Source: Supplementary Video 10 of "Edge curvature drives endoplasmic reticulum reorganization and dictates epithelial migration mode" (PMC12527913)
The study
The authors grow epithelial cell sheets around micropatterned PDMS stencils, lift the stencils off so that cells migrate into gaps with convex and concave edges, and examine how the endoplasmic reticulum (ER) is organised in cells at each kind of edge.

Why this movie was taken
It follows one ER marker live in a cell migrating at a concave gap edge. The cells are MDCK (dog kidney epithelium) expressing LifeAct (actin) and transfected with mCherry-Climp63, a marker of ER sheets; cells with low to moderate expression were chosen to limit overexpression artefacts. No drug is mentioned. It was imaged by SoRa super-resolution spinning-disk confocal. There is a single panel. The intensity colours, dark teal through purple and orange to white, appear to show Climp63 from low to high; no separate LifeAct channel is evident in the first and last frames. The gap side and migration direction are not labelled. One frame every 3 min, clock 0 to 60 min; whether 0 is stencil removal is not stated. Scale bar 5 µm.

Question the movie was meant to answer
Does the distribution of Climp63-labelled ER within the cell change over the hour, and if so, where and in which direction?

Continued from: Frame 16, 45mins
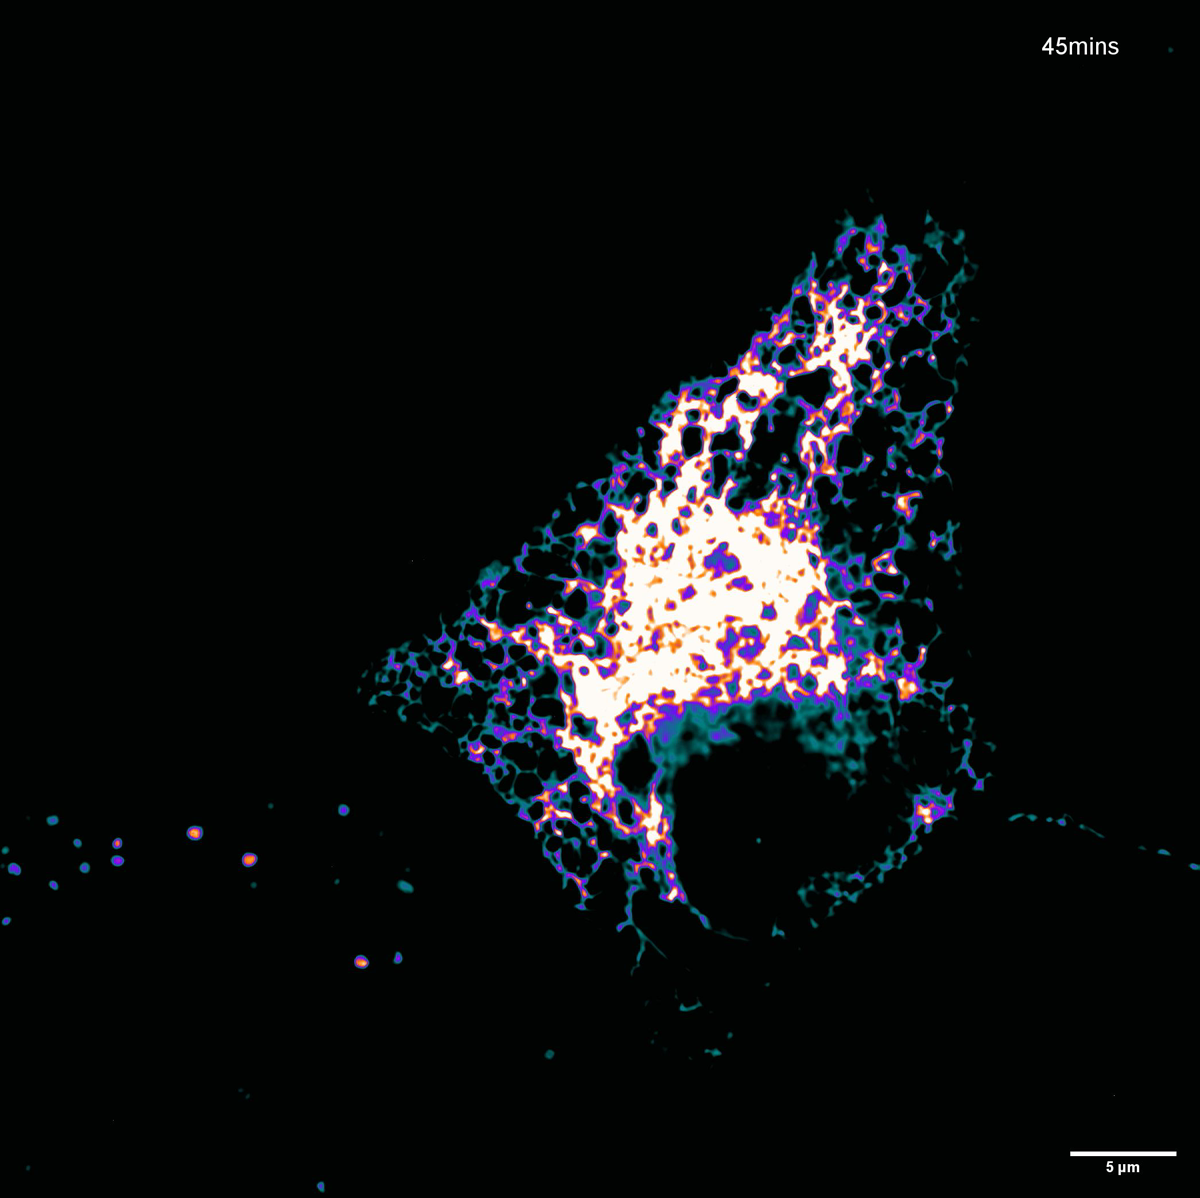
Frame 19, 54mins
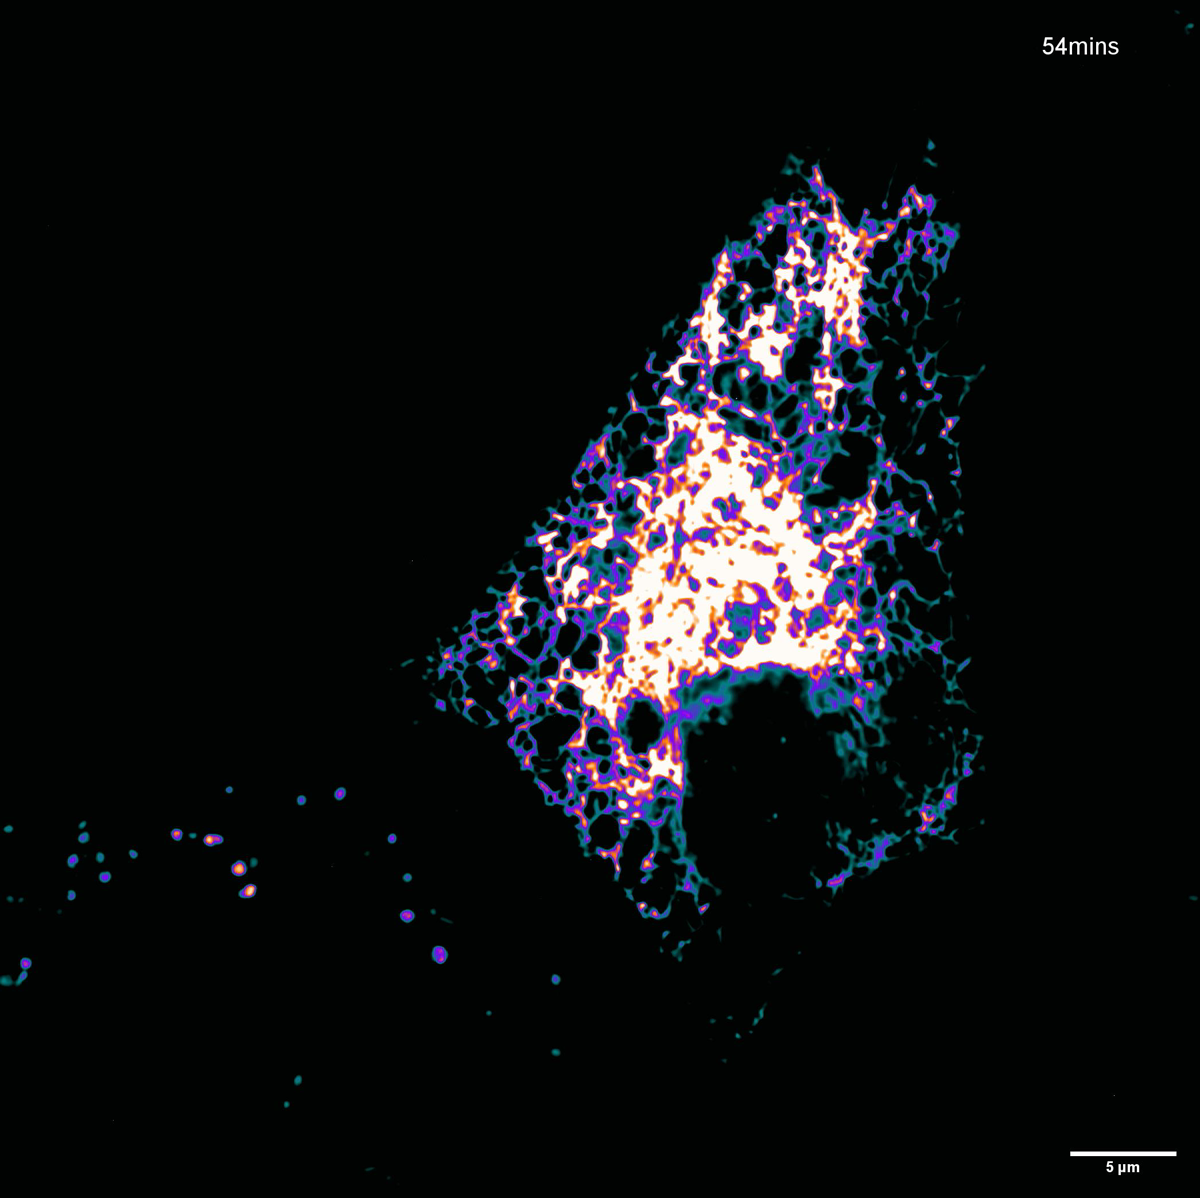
The cell drives its front further into the gap, mainly through the gap-facing of its two lobes, and its Climp63-rich ER tapers toward that lobe, though the dense bridge built earlier does not last. The lobe gains about 2 µm by 48 min, then shifts about 2 µm sideways toward the gap as the border beside it fills out. The second lobe advances only about 1.5 µm and holds sparse network, and a cleft opens between them. The opposite flank draws in by about 3 µm, shortening the edge to roughly 30 µm. Uneven protrusion and contraction could together do this; actin is not visible.

The nuclear front moves forward about 1.5 µm, yet the block's leading tip advances roughly 3 µm, beyond simple carriage. The block becomes wedge-shaped and more perforated, while its tail beside the nucleus thins. By 51 min the bridge is reduced to open network, leaving sheet-like patches in the leading lobe that travel forward with it. The route was therefore transient, but the forward bias persists, probably through continual sheet–tubule remodelling as the cell body moves.

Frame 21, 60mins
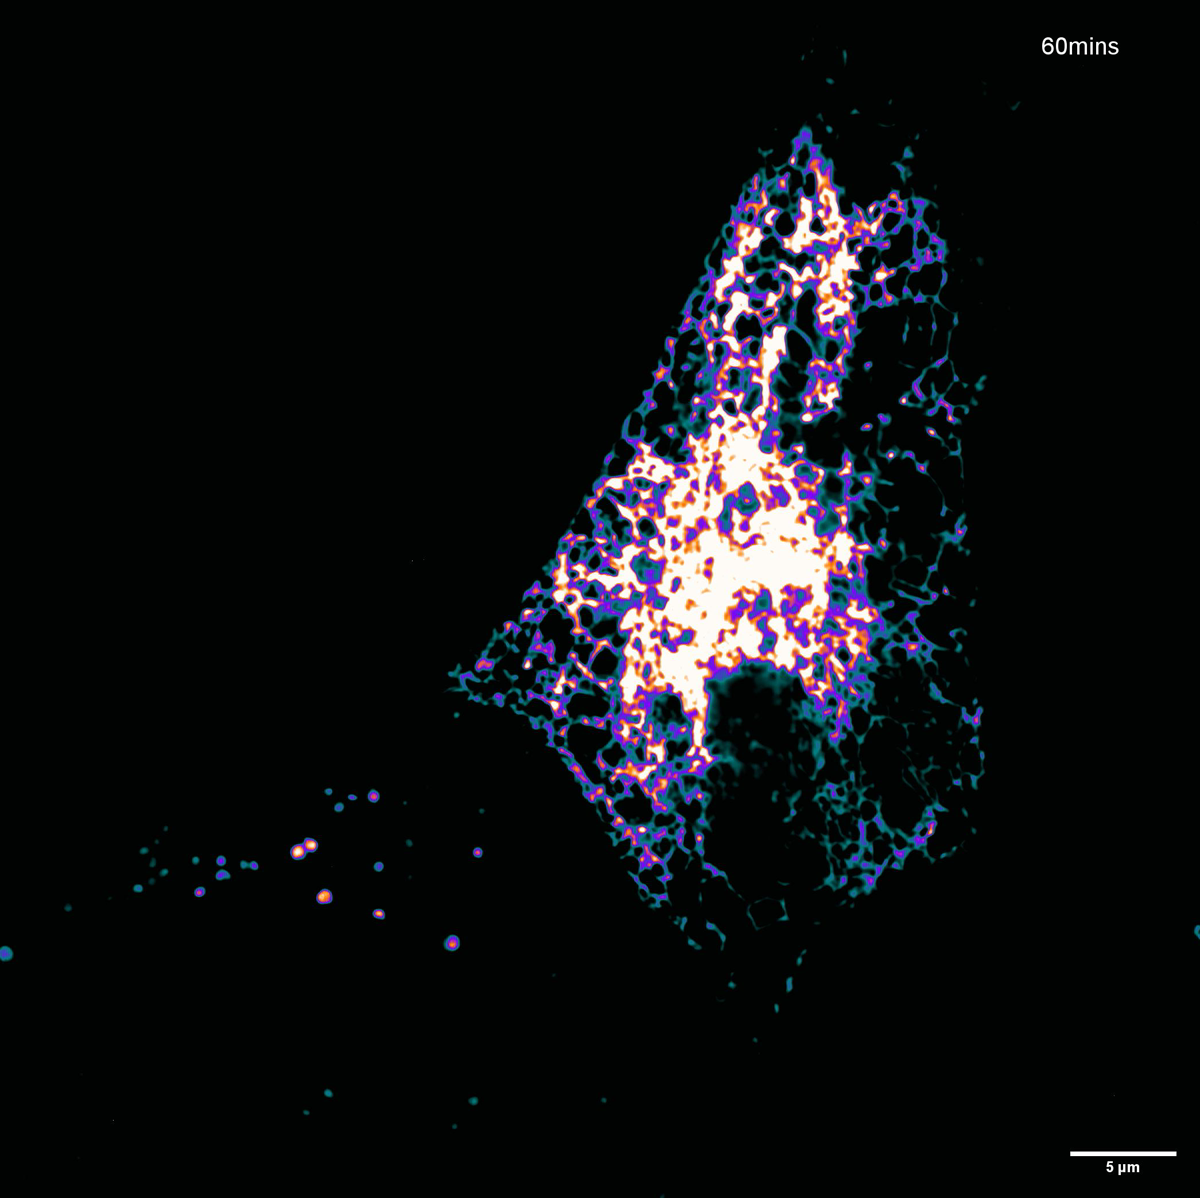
The cell narrows across its gap-facing side while its Climp63-rich ER becomes more drawn out toward the leading lobe. That lobe extends by about 1.5 µm, the second lobe stays in place, and the opposite flank draws in by about 1 µm. Between them, the flank half of the border moves back roughly 1 µm and the ER limit straightens, as an edge pulled taut might, though actin is not visible.

The nuclear front stays almost still, so carriage cannot explain this remodelling. The block's outer flank pulls inward and its tip shifts toward the cell's midline. By 60 min a narrow sheet-like strand, formed mostly in the last three minutes, rejoins the block to the patches in the leading lobe, which also become more linear. Tracks such as microtubules could align them. Sheets against the nuclear front become more perforated. On the corner side of the nucleus, open network fills in, leaving the ER-poor oval only about 6.5 µm wide at 57 min, and by 60 min faint network lies across it and the rear. The nucleus may be narrowing or turning as the cell body is squeezed, or ER may be spreading beneath it; a focus shift could look the same.

Over the hour, a band parallel to the edge compacts ahead of the nucleus, then extends into the advancing front. Sheet-rich ER keeps its gap-side bias, through reversible local rearrangements, in this one cell.

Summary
Climp63 marks the sheet-rich part of a continuous ER that remodels between sheets and tubules as this MDCK cell migrates. At 0 min a dense, perforated band lies along the concave border, ahead of the probable nucleus. By 9–18 min the border advances while the sheets lag and compact against the nuclear front, leaving open network ahead. From 18 to 27 min the corner retracts and the cell shortens along its edge. From 27 to 36 min it advances again and the nucleus and sheets follow, with sheet patches forming near the border. At 45 min a dense bridge reaches the edge, and the corner has broadened into two lobes, the gap-facing one leading. The bridge opens into network by 51 min, and a narrow strand links the block to patches in that lobe at 60 min. The leading point ends about 17 µm from the starting corner, though after 36 min the lead passes to the new lobe; the nuclear front moves about 5 µm, and sheet-like ER extends between them. Microtubule pulling, actin-driven contraction and sheet–tubule conversion are plausible mechanisms, but none is visible.

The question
Yes, Climp63-rich ER changes distribution, but the movie answers only partly. It begins in front of the nucleus (0 min), compacts there (18 min), then spreads forward toward the edge and especially the leading lobe (36, 45 and 60 min), while the rear stays sparse. The share of the brightest ER lying outside the compact block falls from about 30% to 7% by 18 min, then rises to about 35% by 60 min. The densest pool never leaves the nuclear front, so this is extension of an existing bias rather than wholesale relocation to the edge. Cell-body movement explains some of the shift. Saturation prevents quantification of amounts, and focus may vary. The gap side is inferred, though a companion two-colour movie shows ER ending at an actin-lined, inward-curving border facing empty space. In companion Sec61β movies, dense ER also spreads toward the border in a concave-edge cell, and a convex-edge cell also holds a dense spine pointing to its front. One Climp63 cell, without a convex Climp63 cell, cannot show that edge curvature is the cause.

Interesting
1. Sheets lag the edge, then catch up: the border advances before 18 min, but sheet patches fill the front mainly after 27 min. Tubules may enter new space first and mature into sheets; dense ER can also be clustered tubules or sheets with nanoholes (PMC6314542). Moderately confident of the sequence, less of the mechanism. Image Climp63 with a tubule marker, a general ER marker and microtubules, unsaturated and in z-stacks.

2. The sheet axis swings further than the edge: the long axis of the brightest ER turns by about 55°, mostly from 27 to 48 min, whereas a line from flank to leading point turns by about 23°. ER may follow protrusion and cell elongation rather than curvature itself. Climp63 binds preferentially to centrosomal microtubules in other cells (PMC8732269), so centrosome position is a candidate. The reorientation is clear, the cause uncertain. Confine cell shape on micropatterns, label the centrosome, or perturb contractility or microtubules.

3. Round, mobile Climp63-channel puncta lie beyond the tapered flank throughout, apparently detached from the network. They could be mCherry retained in a neighbour's lysosomes, ER turnover products or extracellular debris. Low confidence. Co-stain lysosomes, a luminal ER marker and plasma membrane, and check untransfected sheets.

